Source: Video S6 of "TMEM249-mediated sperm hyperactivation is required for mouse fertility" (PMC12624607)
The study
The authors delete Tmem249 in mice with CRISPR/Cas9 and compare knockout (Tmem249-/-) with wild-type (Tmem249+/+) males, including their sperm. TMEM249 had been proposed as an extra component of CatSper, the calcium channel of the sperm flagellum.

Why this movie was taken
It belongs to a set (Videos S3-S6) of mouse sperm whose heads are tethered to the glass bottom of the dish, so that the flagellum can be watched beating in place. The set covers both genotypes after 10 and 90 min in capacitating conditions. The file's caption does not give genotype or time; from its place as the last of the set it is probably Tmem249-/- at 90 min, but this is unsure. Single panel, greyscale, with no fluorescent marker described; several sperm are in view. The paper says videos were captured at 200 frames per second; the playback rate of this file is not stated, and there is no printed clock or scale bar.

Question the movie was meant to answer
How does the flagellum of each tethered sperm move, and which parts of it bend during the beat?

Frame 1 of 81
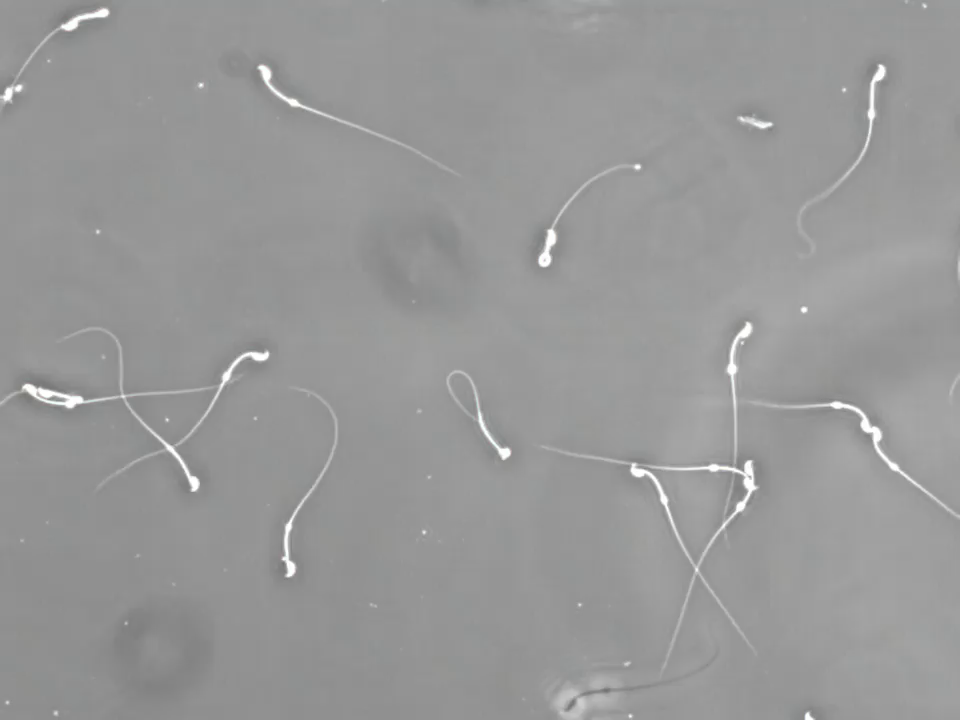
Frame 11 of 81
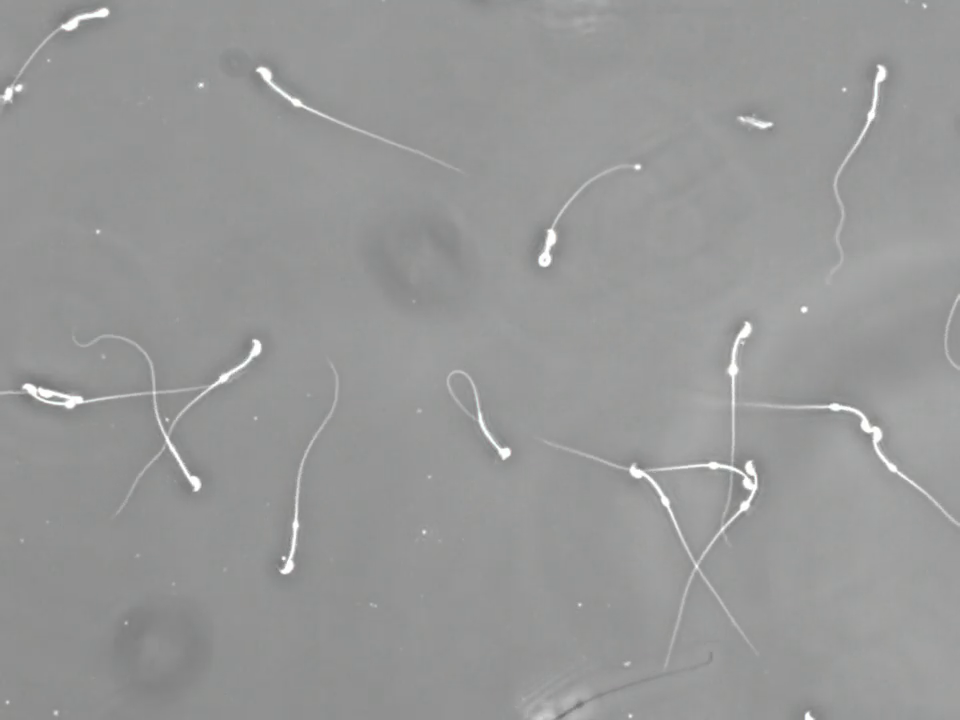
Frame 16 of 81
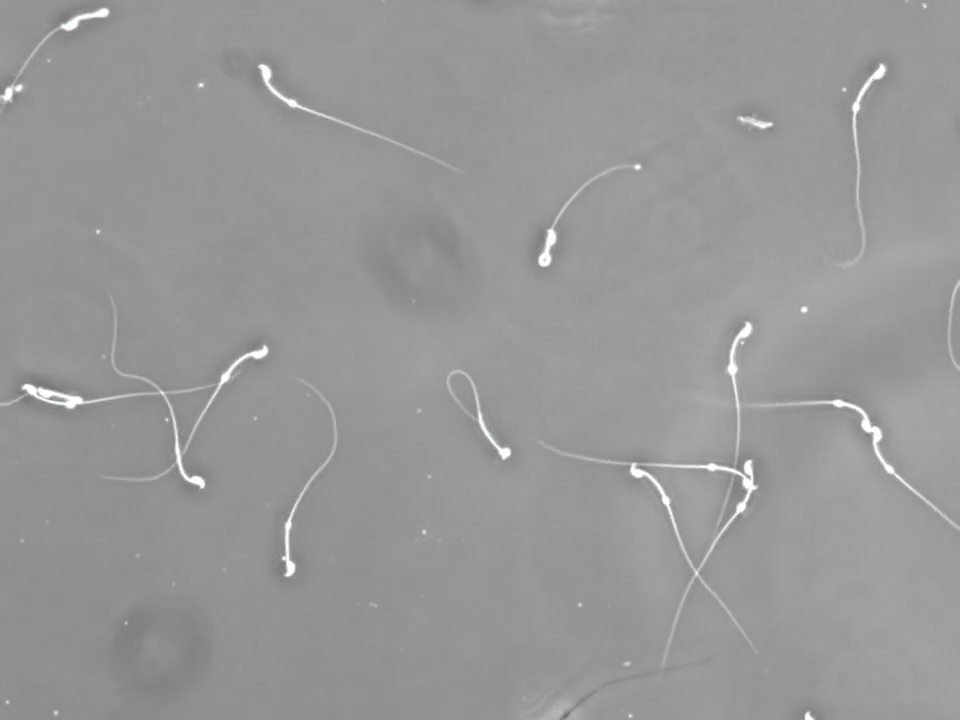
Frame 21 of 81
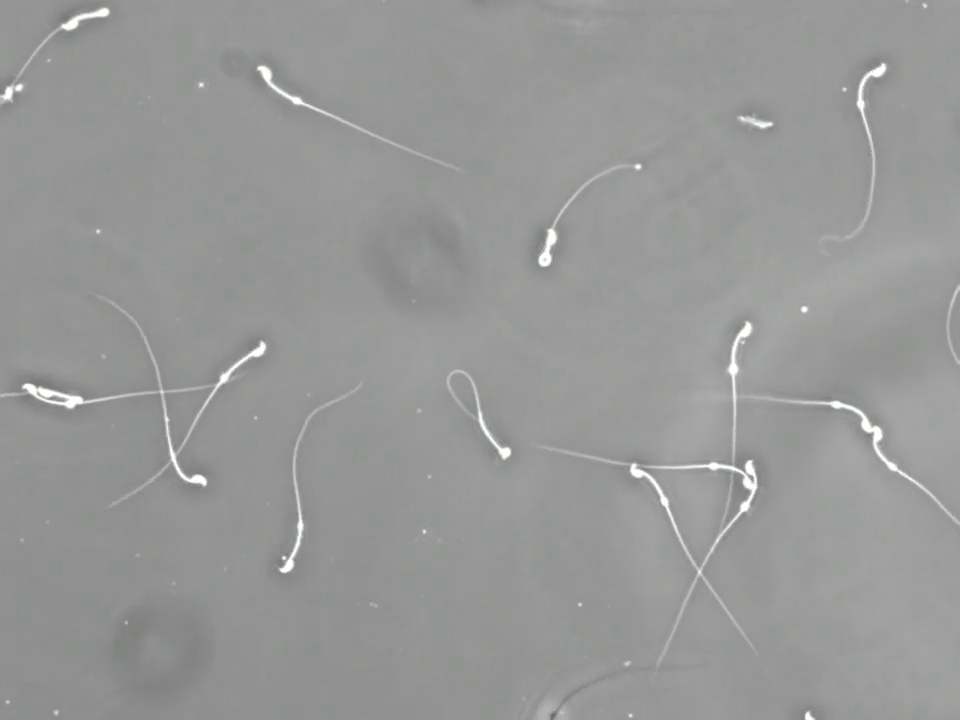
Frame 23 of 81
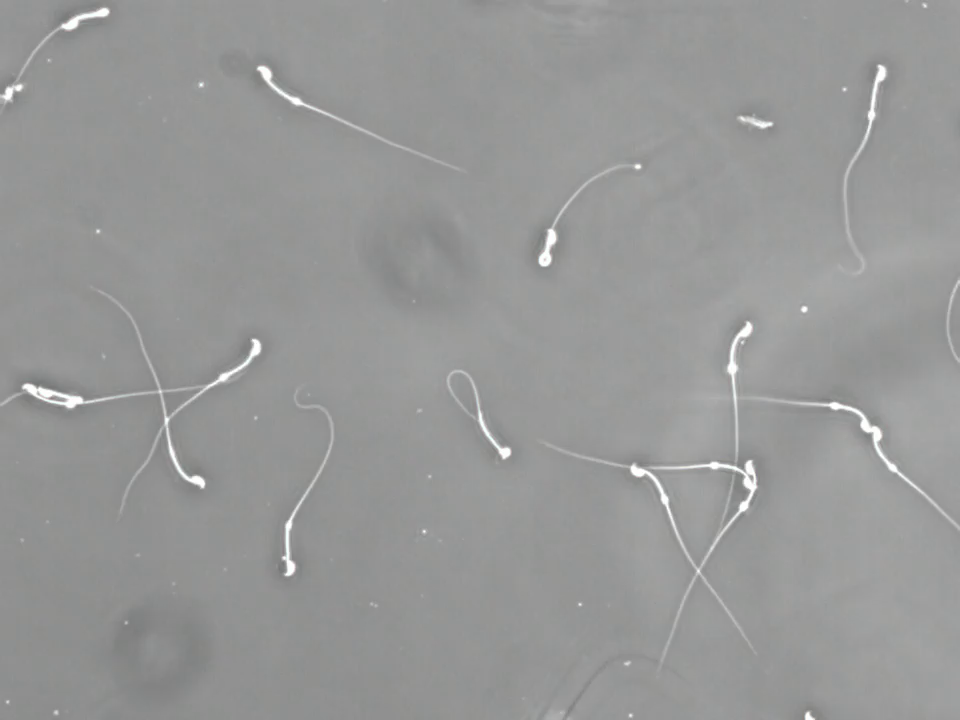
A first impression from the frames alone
The upper cell's junction bead barely moves while its head pivots, so this cell may have a second anchor. Seen: in every sampled frame the junction bead keeps almost the same place beside the tip of the motionless neighbour's tail. This holds when the midpiece is arched (frames 1, 7, 29, 39, 80) and when it is relaxed or reversed (11, 23, 28, 37, 79). The midpiece bows and the head swings at one end, while the principal piece swings at the other. In the lone cell the junction instead sweeps sideways as the midpiece reverses (14, 39, 73 against 30, 64), as expected for a tether only at the head. Inference: the bead may be stuck to the glass or to the neighbour's tail tip. A midpiece held near both ends can buckle to a preferred side, so its sustained anti-hook arch could be partly mechanical. My notes argued against adhesion because the arch reverses, but a pinned strut can also snap between sides. This weakens the use of this cell as evidence for calcium-dependent asymmetry.

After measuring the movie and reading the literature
One sperm is held at two points
One of four beating mouse sperm measured in this movie is held not only at its head but also near the joint between midpiece and main tail, so its midpiece bends but does not sweep sideways; what holds it, and whether that makes its midpiece arch more to one side, is untested.

What cannot be tested here comes first: nothing in the movie shows what holds the cell, and no recording exists without the hold, so the cause of its arch is open.

In this movie of tethered mouse sperm (probably Tmem249-/- after 90 min; not stated in the file) four beating cells could be traced. Three swing about the head. In one of the four, the upper cell of a crossing pair, the bead joining midpiece and principal piece stays in place while the head pivots on one side and the tail swings on the other.

Over 57 distinct images, the upper cell's midline scatters sideways at the junction by 0.31 px (0.25-0.36), against 6.4, 7.5 and 10.9 px in the others. A separate bead tracker gives 1.18 x 0.52 px. The line from neck to junction rotates by 0.9 degrees SD, against 10-13. Motion is larger on both sides of the junction. None of 11 tethered cells in three sister movies has such a waist (7.4-19.0 px). Neck and junction directions are in antiphase (r = -0.89); some unpinned cells reach -0.46, so this is support, not proof.

A second attachment is the best explanation (about 0.93). It gives by about 3 px, mostly lengthwise. The thin end of a still neighbour's tail crosses at the bead but follows it only weakly, so glass and neighbour remain candidates.

The midpiece still bends and reverses. Its bend varies as in the free cells on two windows, but less on a third (9.3 against 11-14 degrees), and its distal tail swings less. Judged by sideways sweep alone it would look stiff, so it is a poor cell for judging stiffness.

The suggestion that pinning makes the anti-hook arch is weaker. Four of four cells lean anti-hook, and the unpinned lower cell nearly matches the pinned one on one window (28.5 against 31.5 degrees). The pinned cell is nevertheless the most biased on all three windows, so a mechanical share is possible. An anti-hook bend is already known in CatSper-zeta-null sperm (PMC5362262).

The paper does not mention a second attachment. Its Fig. 1J knockout panel at 90 min has a waist two-thirds along. Rotating traces onto a distal point makes that waist in all four of our cells and also hides the pinned cell's own waist. The figure therefore cannot tell us whether this cell was plotted.

This is a sound caution about one cell. It does not overturn the paper's claim; loose attachment of mouse sperm is already known (PMC4354980).

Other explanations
1) A natural low-amplitude point of the beat. For: three sister-movie cells also have moderate negative neck-bead correlation (-0.34, -0.37, -0.46), as has still260 (-0.42), so that sign alone is not diagnostic. Against: 14 of 14 other beating tethered cells scatter by 6.4-19.0 px at the junction. Probability 0.04.
2) A weakly beating or stiff cell. For: the upper cell's distal tangent swings less (SD 9.5 deg at s=75 vs 12.8, 16.5, 17.9) and on the window without the neck its midpiece bend varies least (SD 9.3 vs 12.6, 11.2, 13.6). Against: on s 15-38 and 18-34 it varies as in the others (about 20 vs 16-23; 12.3 vs 14.8, 9.5, 14.2), the arch reverses, and weakness does not make a waist with larger motion on both sides. As the sole cause: 0.02.
3) Tracking or overlap artefact. Against: two trackers agree, overlays sit on the cell, and the same method follows large bead sweeps elsewhere. 0.01.
4) Duplicated frames. Against: only distinct images used. Under 0.01.
5) Glass versus neighbour's tail as the anchor: not separable.

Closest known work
Nearest: PMC4354980 (opened, passages), mouse sperm loosely attached to the chamber at the base of the head, and to each other in duos or trios; attachment prevents rolling. Same: accidental attachments to glass or to other cells change how movement looks. Differs: no hold at the annulus or two-point restraint in the passages read. What is left as new is one cell with a second, hinge-like hold near the annulus.
PMC5362262 (opened, passages): tethered CatSper-zeta-null mouse sperm have a rigid proximal flagellum, beat only distally at 90 min and stay bent anti-hook. Same: assay and anti-hook bias, a known explanation for the bias without a pin. Differs: no second anchor in the passages read.
PMC8159377 (opened, passages): mouse sperm tethered chemically at the head; says the tether force cannot be measured directly. Differs: head tether only.
PMC5680276 (abstract only): head-tethered human sperm; average curvature and buckling discussed. 
PMC4440731 (abstract only): ejaculated mouse sperm stick to glass early in incubation.

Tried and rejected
- Claimed earlier that Fig. 1J excludes the pinned cell because its waist is not at the annulus. Withdrawn: alignment hides that waist.
- Claimed earlier that the pinned midpiece bends as much as the free ones. Narrowed: true on two of three windows, not on s 20-38.
- Neighbour's tail dragged by the bead: weak correlations only; not decisive.
- Periodogram of the arch: peak power 0.13-0.19; no beat frequency obtained.
- Midline traces in mmc6 and some in mmc4 and mmc5 derailed on debris or turned at the head; repeated with a brightness filter. mmc6 D changed from r -0.89 to 0.01, so its first value was an error. The filter checks only s 14-49.

